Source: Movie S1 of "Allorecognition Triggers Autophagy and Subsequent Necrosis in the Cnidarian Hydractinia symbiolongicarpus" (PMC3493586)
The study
The authors examine what happens when genetically distinct colonies that share some, but not all, alleles of the allorecognition gene complex grow into contact. They use live imaging, electron microscopy and drug treatments.

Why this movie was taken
It is the continuous live record of an untreated encounter between an rf/ff and an rr/rr colony from congenic lines; which colony is which is not stated. Each began as a small explant of stolonal mat bearing feeding polyps, grown on a cover slip in a flow-through seawater chamber. Gastrovascular canals run through the mat, and polyps can obscure the contact zone. There is no fluorescent marker; this is transmitted-looking light microscopy, one view, 46X, one image every 9 minutes. Many file frames are duplicates (about 294 distinct of 587). No clock or scale bar is visible in the frames supplied. In these experiments imaging paused every two days for up to 1.25 h for feeding and, if needed, brushing the contact area, so jumps may occur.

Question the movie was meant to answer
How do the contact zone, the adjoining mat tissue and the gastrovascular canals of the two colonies change over time, where and when?

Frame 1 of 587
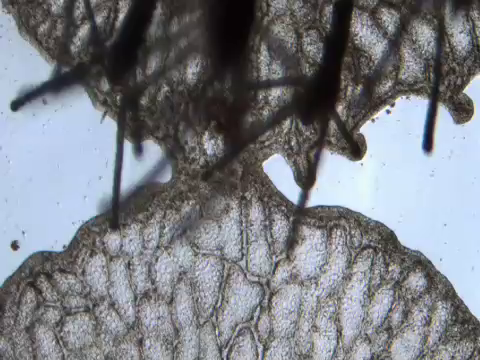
Two *Hydractinia* colonies have met, and their stolonal mats already touch through a short, broad neck of tissue with open water on both sides. Each mat is a pair of ectodermal sheets enclosing a network of endoderm-lined gastrovascular canals. The feeding polyps, which cross the upper colony as dark, out-of-focus columns and tentacles, digest prey and pump fluid through these canals. In the lower colony the canals form a branching mesh around paler mat, many running toward the growing edge, which is a denser, canal-poor rim. The upper colony also extends blunt lobes beside the neck, probably stolon tips or mat outgrowths.

In other work, colonies sharing alleles at both *alr1* and *alr2* fuse, whereas those sharing none reject, with nematocytes massing and discharging at the contact. If the genotypes are written *alr1/alr2*, this pair shares *r* at the first locus only, so the experiment asks how tissues respond to mixed recognition signals.

At present the neck shows no gap, distinct boundary or obvious tissue destruction, which fits adhesion and perhaps early ectodermal fusion. Polyps and dense tissue hide its interior, so neither epithelial continuity nor a shared canal can be confirmed.

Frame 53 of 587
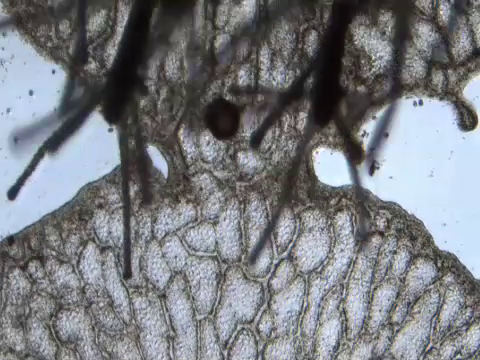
The colonies are extending their union by growing toward each other and adhering at new points, with no visible rejection over roughly seven hours. The upper colony's blunt lobes now behave as growing tips: one beside the neck touches the lower mat after about two hours and has merged by four to five, eliminating the intervening water gap. On the opposite side, a second lobe lengthens while the lower mat bulges to meet it; by the end they appear joined, nearly enclosing a seawater pocket, though tentacles hide part of the contact.

The neck is now wider, with pale mat through much of it, which favours ectodermal fusion. After about two hours a double-walled canal of the lower colony already runs up into the neck and meets an arch below the upper colony's islands. The authors' canal tracing of this encounter also draws the two networks joined at that stage, so gastrovascular joining is likely, although flow is not resolved. The dense patch at the first new contact clears somewhat, so it was probably overlapping tissue or a tentacle rather than lasting damage. Elsewhere, the lower mat's margin advances and its scallops fill in, consistent with continued healthy growth.

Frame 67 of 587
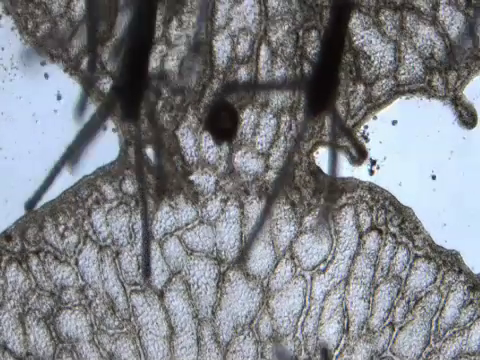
Over about two hours, the colonies consolidate their union, and neither shows rejection damage. The strip of tissue closing the seawater pocket, previously hidden by tentacles, is now visible as continuous mat. The pocket itself shrinks, even allowing for the tentacle that partly covers it at the end, probably because ectoderm spreads and adheres along its rim. On the other side of the neck, the notch stays open and narrows only slightly as the lower mat's margin rises into it. Beside it, a blunt projection from the upper colony, probably a stolon tip, has not clearly touched the lower mat.

Canals near the junction alternately widen and narrow, consistent with polyp-driven pumping, though sampling every eight to nine minutes cannot follow each pulse or show flow direction. Midway, an open canal at the junction arch continues up beside an upper-colony island while lower-colony canals reach the arch from below. This makes a joined canal system more likely, with shared flow still unproven. The lower mat's free edges also continue to creep outward, as expected of healthy growing tissue.

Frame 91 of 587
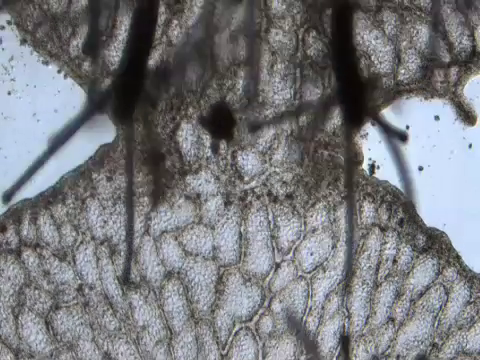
The colonies have closed the last visible water gaps beside the neck, so their union is broader about 3.4 hours later, with no clear rejection. The seawater pocket is gone early in the interval, its rims apparently sealed by spreading ectoderm. On the other side, the upper colony's projection curves down as the lower mat's margin rises to meet it. Its tip reaches the mat late, briefly trapping a sliver of water that then disappears, so the projection was an advancing tip and its contact looks like adhesion followed by ectodermal joining.

Brownish, dense tissue comes and goes at both flanks, and small dark granules now line part of the junction. These might be crowded cells, gathering nematocytes or debris, which this contrast cannot separate. Lower-colony canals are dilated up to the junction, where a short, open arch joins them and turns up beside an upper-colony island. A shared canal path is therefore plausible, although flow through it is not shown.

Between the two large polyps, a dark disc near the neck sprouts its first short tentacles, so it is a young polyp developing on the upper colony beside the contact.

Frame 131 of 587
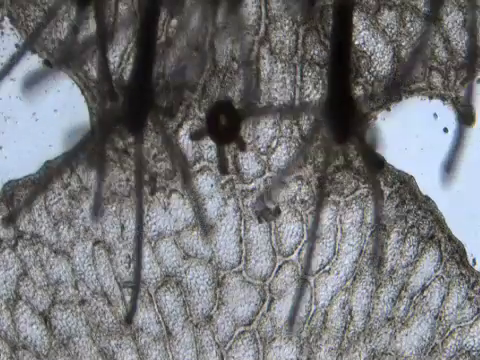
The colonies keep building a shared mat, with no rejection visible after about 5.6 more hours. Their ectoderm fills the narrow angles beside the neck, and one jagged inlet becomes a smooth, outward-shifted curve, probably through cell spreading and continued growth.

The endodermal canals are now remodelling at the junction. Brownish, dense tissue thickens at both flanks early on; on one flank it gives way to paler mat with an arching canal. Lower-colony canals open into the junction arch, whose branches run up between the upper colony's islands. The canals repeatedly narrow and widen, with some in both colonies open at the end. The two networks therefore look joined, as the authors' tracing also shows, and changing calibre fits polyp pumping, but no flow is visible.

The dark granules gather into a loose clump that shifts position, so they were probably surface debris rather than massed nematocytes. The young polyp beside the junction keeps developing: its tentacles increase from stubs to several slender arms, showing that growth continues next to the foreign tissue.

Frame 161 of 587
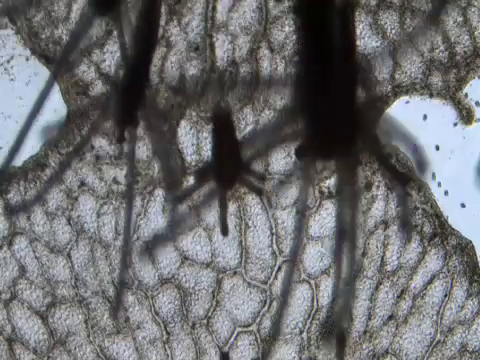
The colonies keep broadening their shared ectoderm over about 4.2 hours, without a breach. On one flank the inlet retreats markedly as mat fills its corner; on the other, the notch moves outward only slightly.

Next to that second notch, brownish granular tissue builds up along the contact over the first hour or so, and an arching canal there loses its outline. Similar dense tissue appeared earlier at both flanks and cleared. This patch also looks smaller and broken up later, although an enlarged polyp silhouette finally hides much of it. It could be crowded nematocytes, cells being cleared or material in a narrowed canal; unstained tissue cannot separate these.

Late in the interval the polyps briefly contract together, then re-extend. With their tentacles withdrawn, the contact is exposed as continuous mat, with faint canal lines on both sides. The canals look narrow then, whereas open double walls appear before and after, which fits continued pumping. The contracted central polyp carries a ring of about six short, stubby tentacles, and its column is longer in side view by the end, so its growing display is development as well as posture.

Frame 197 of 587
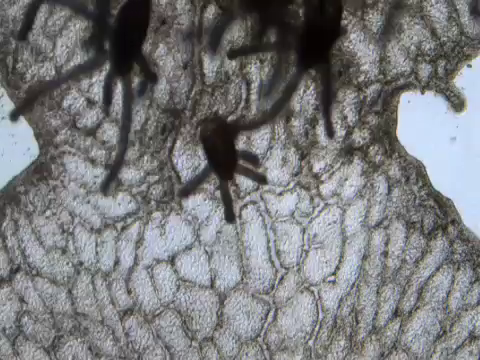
The colonies keep widening their shared mat over about five hours, with no breach or separation. Ectoderm steadily fills one flank's inlet, pushing its inner edge well outward, while the opposite notch shifts much less, so joining tissue still spreads unevenly.

At the very end, between two successive images, the polyps shorten, the central one bends, the focus changes and dark granules disappear from the contact and the mat's edge. This abrupt break fits one of the feeding or cleaning pauses, lasting about half an hour, with the polyps contracting after handling. Loss of the granules again favours loose surface material over embedded nematocytes.

Near the notch, the mat is now mostly pale and canal-bearing, so the earlier brown patch was transient. Lower-colony canals stay open and, with the tentacles withdrawn, can be followed into an arch that continues toward the upper colony's islands. Brownish, irregular tissue still makes canals harder to follow elsewhere in the upper colony. The open arch supports a joined canal network; shared flow is still not seen.

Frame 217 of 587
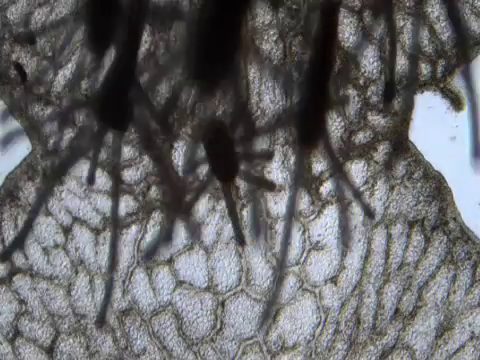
The polyps recover after the break and re-extend over the first hour or two of this roughly 2.8-hour interval, so their shortening was reversible. The central polyp lengthens until about mid-interval, then becomes short and stout again, through muscular contraction or tilting.

Beneath them, the shared mat persists without a gap, and both flank inlets retreat slightly as tissue fills their inner edges. Within about an hour, the canal mesh at the junction and in the upper colony turns thick and brownish around small, rounded islands of pale mat. This onset, soon after the probable feeding pause, suggests digested food filling the canals. In a related hydroid, fed polyps empty their meal into the canals within about two hours [PMC4567339]. Endodermal thickening or nematocyte crowding cannot be excluded without a marker.

Lower-colony canals repeatedly open and narrow, so pumping probably continues. Near the notch, a grainy, canal-poor shoulder becomes clearer, perhaps from ectodermal thickening or canal closure. Extended tentacles hide much of the contact, so passage of this material between colonies is not established, and I see no clear rejection damage.

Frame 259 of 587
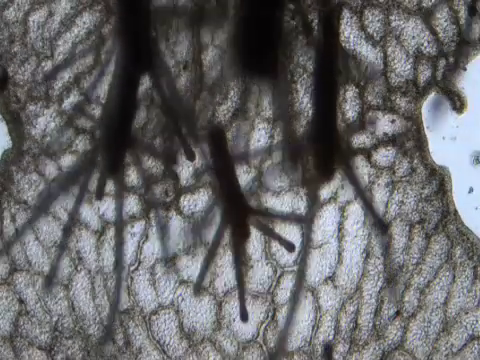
The colonies keep filling in their shared mat over about six hours, and no gap or lasting tissue loss opens at the junction. Ectoderm now advances on both flanks: one inlet retreats almost out of view, and the slower notch opposite is filled by a rounded, dense rim of mat, while the upper colony's hooked outgrowth still projects freely.

Early on, the polyps contract together for a single image and uncover the contact. Thick, brownish strands then form one continuous mesh from the upper colony through the junction, and lower-colony canals connect to its near edge. This is the clearest view yet of joined canal networks. The strands thin and lighten within hours, which favours food in the canals being absorbed or moved on over a lasting mass of nematocytes. Later, long, double-walled canals open in the upper colony and run down to the contact while lower-colony canals approach from the other side; direction of flow remains unknown.

The central polyp extends, looks stout briefly, then lengthens again with tentacles spread, so contraction or tilting remains reversible and the animal appears healthy.

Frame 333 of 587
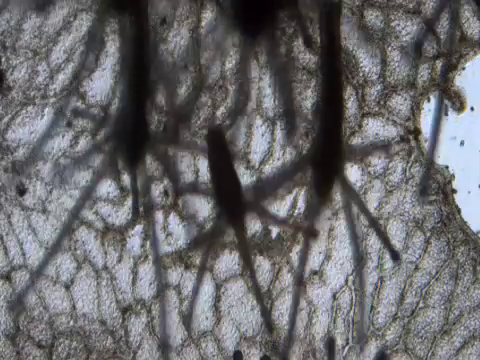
The joined tissue now shows the first convincing sign of incompatibility, after most of a roughly ten-hour interval in which the colonies still looked fused. Just past mid-interval the polyps contract and uncover a small brownish, granular bar beneath the central polyp, with narrow strands fanning into it. The bar spreads sideways into a ragged band across the mat and lasts to the end. It lies about one canal-island length toward the lower colony from the original neck, rather than on the first line of contact.

By the end, sharp-edged clear spots sit in and just above the band. They look brighter than the grainy mat, so they may be small tears or badly thinned tissue, though tentacles cross the area. The band is probably dying or contracting tissue, collapsed canals, or gathered nematocytes; unstained tissue cannot separate these. In other work, pairs matched at only one *alr* gene fuse transiently and then reject [PMC3084292], which fits this delay.

Damage is confined so far. The polyps contract at least twice but extend again, one flank's inlet has closed out of view, and mat beside the opposite notch remains joined. Canals stay traceable on both flanks, but their outlines are lost in the band.

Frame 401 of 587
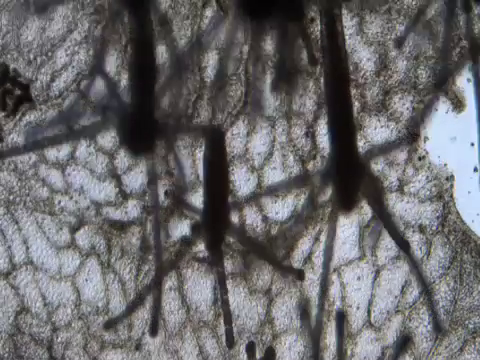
Incompatibility stays centred beneath the central polyp over about 9.5 hours, but the band is organising rather than fading. It becomes densest and reddish-brown around mid-interval. A brief contraction of the polyps then uncovers it as a brown bar edged by a thin, pale line, with lower-colony canals ending or arching beneath it. By the end it is thinner and patchier, yet still present. Brown strands also begin to extend from it toward the notch. Canal connections through the centre are therefore probably being lost.

Most of the sharp-edged clear spots disappear early and none grows into a hole, so they were more likely thinned mat than lasting tears. One bright spot remains beside the central polyp late on. The brown material could be cells or canal contents accumulating and being cleared, and nematocytes or dying endoderm remain possible.

The lower colony's canals change too. Their open, double-walled outlines shrink to thin single lines, and a large pale island beside the contact appears canal-free, through emptied or closed lumens or a resting phase of pumping. The open notch scarcely advances and its hooked outgrowth shrinks, so marginal growth there has stalled. The polyps re-extend after contracting, arguing against colony-wide damage.

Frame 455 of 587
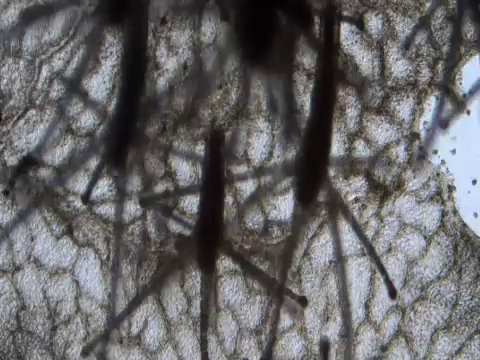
A boundary now divides the shared mat through its middle, so the incompatibility response has become a separation while the colonies stay attached over about 7.6 hours. Early in the interval the polyps contract and expose a curved seam running from near the far flank, beneath the central polyp, toward the notch-side polyp. Its centre carries a thin, sharp, bright line. Lower-colony canals end or bend beneath it, and the upper colony's small, rounded mesh stops above it. No open canal can be followed across this exposed stretch, so canal connections there have probably been lost. A later contraction shows the same seam, now clearer toward both flanks.

Near the open notch, brown tissue first looks patchy, then condenses after mid-interval into a dark, reddish-brown knot where several canals meet. Nearby upper-colony canals look thicker and browner. Endoderm or particle-laden contents are probably accumulating in narrowing canals; gathered nematocytes or dying cells would look similar.

The notch barely advances, and its rim looks ragged with more dark granules nearby, perhaps shed cells or debris. No hole opens, and the polyps extend again after each contraction.

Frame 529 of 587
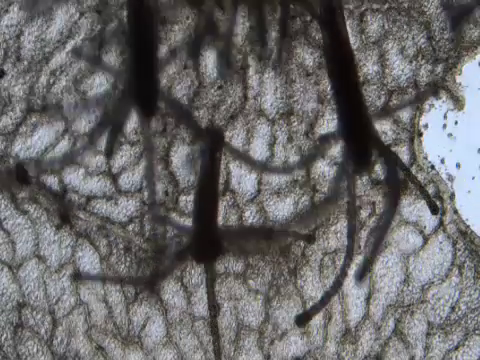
The separation extends to both flanks and thickens over about ten hours, while the mats stay attached. In the first hour the contracted polyps uncover a single curved seam from the far flank to the dark knot near the notch, so the boundary is already nearly continuous. Further contractions show it again later, in almost the same place. The knot broadens into a brown strip reaching toward the notch-side polyp, and the band between that polyp and the central one also browns and thickens. The seam divides the upper colony's small, rounded mesh from the lower colony's longer islands.

Lower-colony canals arch up to this seam, and none can be followed across it. This fits canals closing or being walled off, with material from dying endoderm, stalled canal contents or gathered nematocytes probably supplying the brown tissue.

At the end, the band looks paler and more diffuse, but the polyps are re-extending from a contraction and their tentacles cover much of it, so clearance is uncertain. The notch neither fills nor tears open, although its margin gains a smooth, pale double edge. Marginal fusion remains stalled without physical separation.

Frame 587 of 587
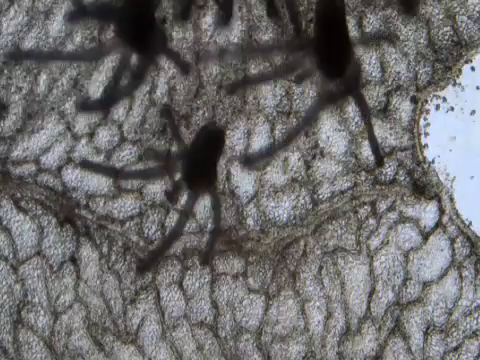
The colonies refine the boundary across their former union, and after about eight further hours they remain attached. Brown material beneath the central polyp is still there once its tentacles move, so the paling I noted last time was not clearance. The seam sharpens gradually. When the polyps contract at the end, it is exposed as one curved, fibrous band running from the far flank to a dark knot beside the notch.

Lower-colony canals stop below this band or bend to follow it, and no open canal can be seen crossing. Any shared circulation has therefore probably been cut off, through canal collapse and local cell death with tissue remodelling. The fine parallel lines resemble the pale double edge now lining the notch, so they may be newly secreted perisarc, the chitinous outer coat, or compacted tissue. Unstained tissue cannot identify the death pathway or exclude nematocytes.

The mats on both sides keep intact canal meshes, so damage stays local. The hooked outgrowth at the notch shortens to a low bump over the second half, probably by resorption. In other work, one-locus matches fuse transiently and then reject [PMC3084292]; here I see the barrier, but no open gap between the colonies.

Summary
Each colony's stolonal mat is a double ectodermal layer enclosing endodermal canals, through which polyps pump fluid. The two mats already touched at the start. Over the first 13 h (frame 91), stolon-like tips and mat margins met, sealing the water gaps beside the neck. Canals of the two colonies came to look joined: a lower-colony canal entered the neck by about 2 h (frame 17), and one mesh crossed the contact at 31 h (frame 221). Until about 37 h (frame 259), the shared mat broadened, canals changed calibre, and a young polyp grew beside the contact. Canals turned brown soon after a probable feeding pause at 28 h, then cleared. This looks like fusion, although flow between colonies was never seen.

By about 43 h (frame 302), a brown granular bar had formed beneath the central polyp. It spread, gained a pale edge line by 52 h (frame 371), and was a curved seam with no visible open canal crossing by 59 h (frame 420). The seam reached both flanks by about 65 h (frame 461), then thickened and sharpened to the end at about 82 h. Polyps contracted repeatedly but recovered, and mats on both sides remained intact.

Times run from frame 1 at 8.4 min per file frame plus the half-hour pause, from the clock on the authors' canal tracings; frame 1 is about 8 h after contact. All frames are distinct. Twice that clock jumps exactly 24 h (frames 320–371 and 528–587) without a visible break, so ages after contact in the later half could be one or two days greater.

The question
The movie answers most of it. It shows ectodermal joining at the neck and flanks (frames 1–91), joined-looking canals (clearest at frames 103–128 and 221), local disturbance (302–333), and a seam that forms first in the middle (371–420) and then reaches both flanks (461). Lower-colony canals end at the seam or bend along it, while adjoining mats keep their meshes. This fits temporary fusion followed by separation of tissues; an open gap is not seen.

It does not prove that the colonies shared circulation, because flow is unresolved. Nor can it show whether cell death, canal collapse or nematocytes made the brown tissue.

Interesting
1. The barrier first appears about one canal-island length toward the lower colony from the original neck, then stays almost in place while the lower mat beneath its middle creeps toward it. Upper-colony tissue may have advanced before rejection, or mixed tissue may have been remodelled. Confidence is moderate for the position and low for the cause. Labelling one colony's cells or genotyping both sides would test it.

2. Disturbance became convincing first near the early contact and later toward the notch. Rejection might follow accumulated contact time, or might spread along canals. Confidence is moderate for the order and low for the cause. Staggered contacts, with canals blocked at chosen points, could separate these.

3. One flank inlet filled out of view, while the opposite notch barely moved after about 37 h (frame 259), beside the future dark knot. Incompatibility may locally suppress marginal growth, but uneven mat shape or nutrition could also explain it. Confidence is low. Replicate one-locus and fully matched pairs, with proliferation labelling at both flanks, would test this.

4. Fine parallel lines in the final seam resemble the pale double edge on the notch margin. The colonies may separate by sealing their edges with new perisarc. Confidence is low; a chitin stain across the seam would test it.

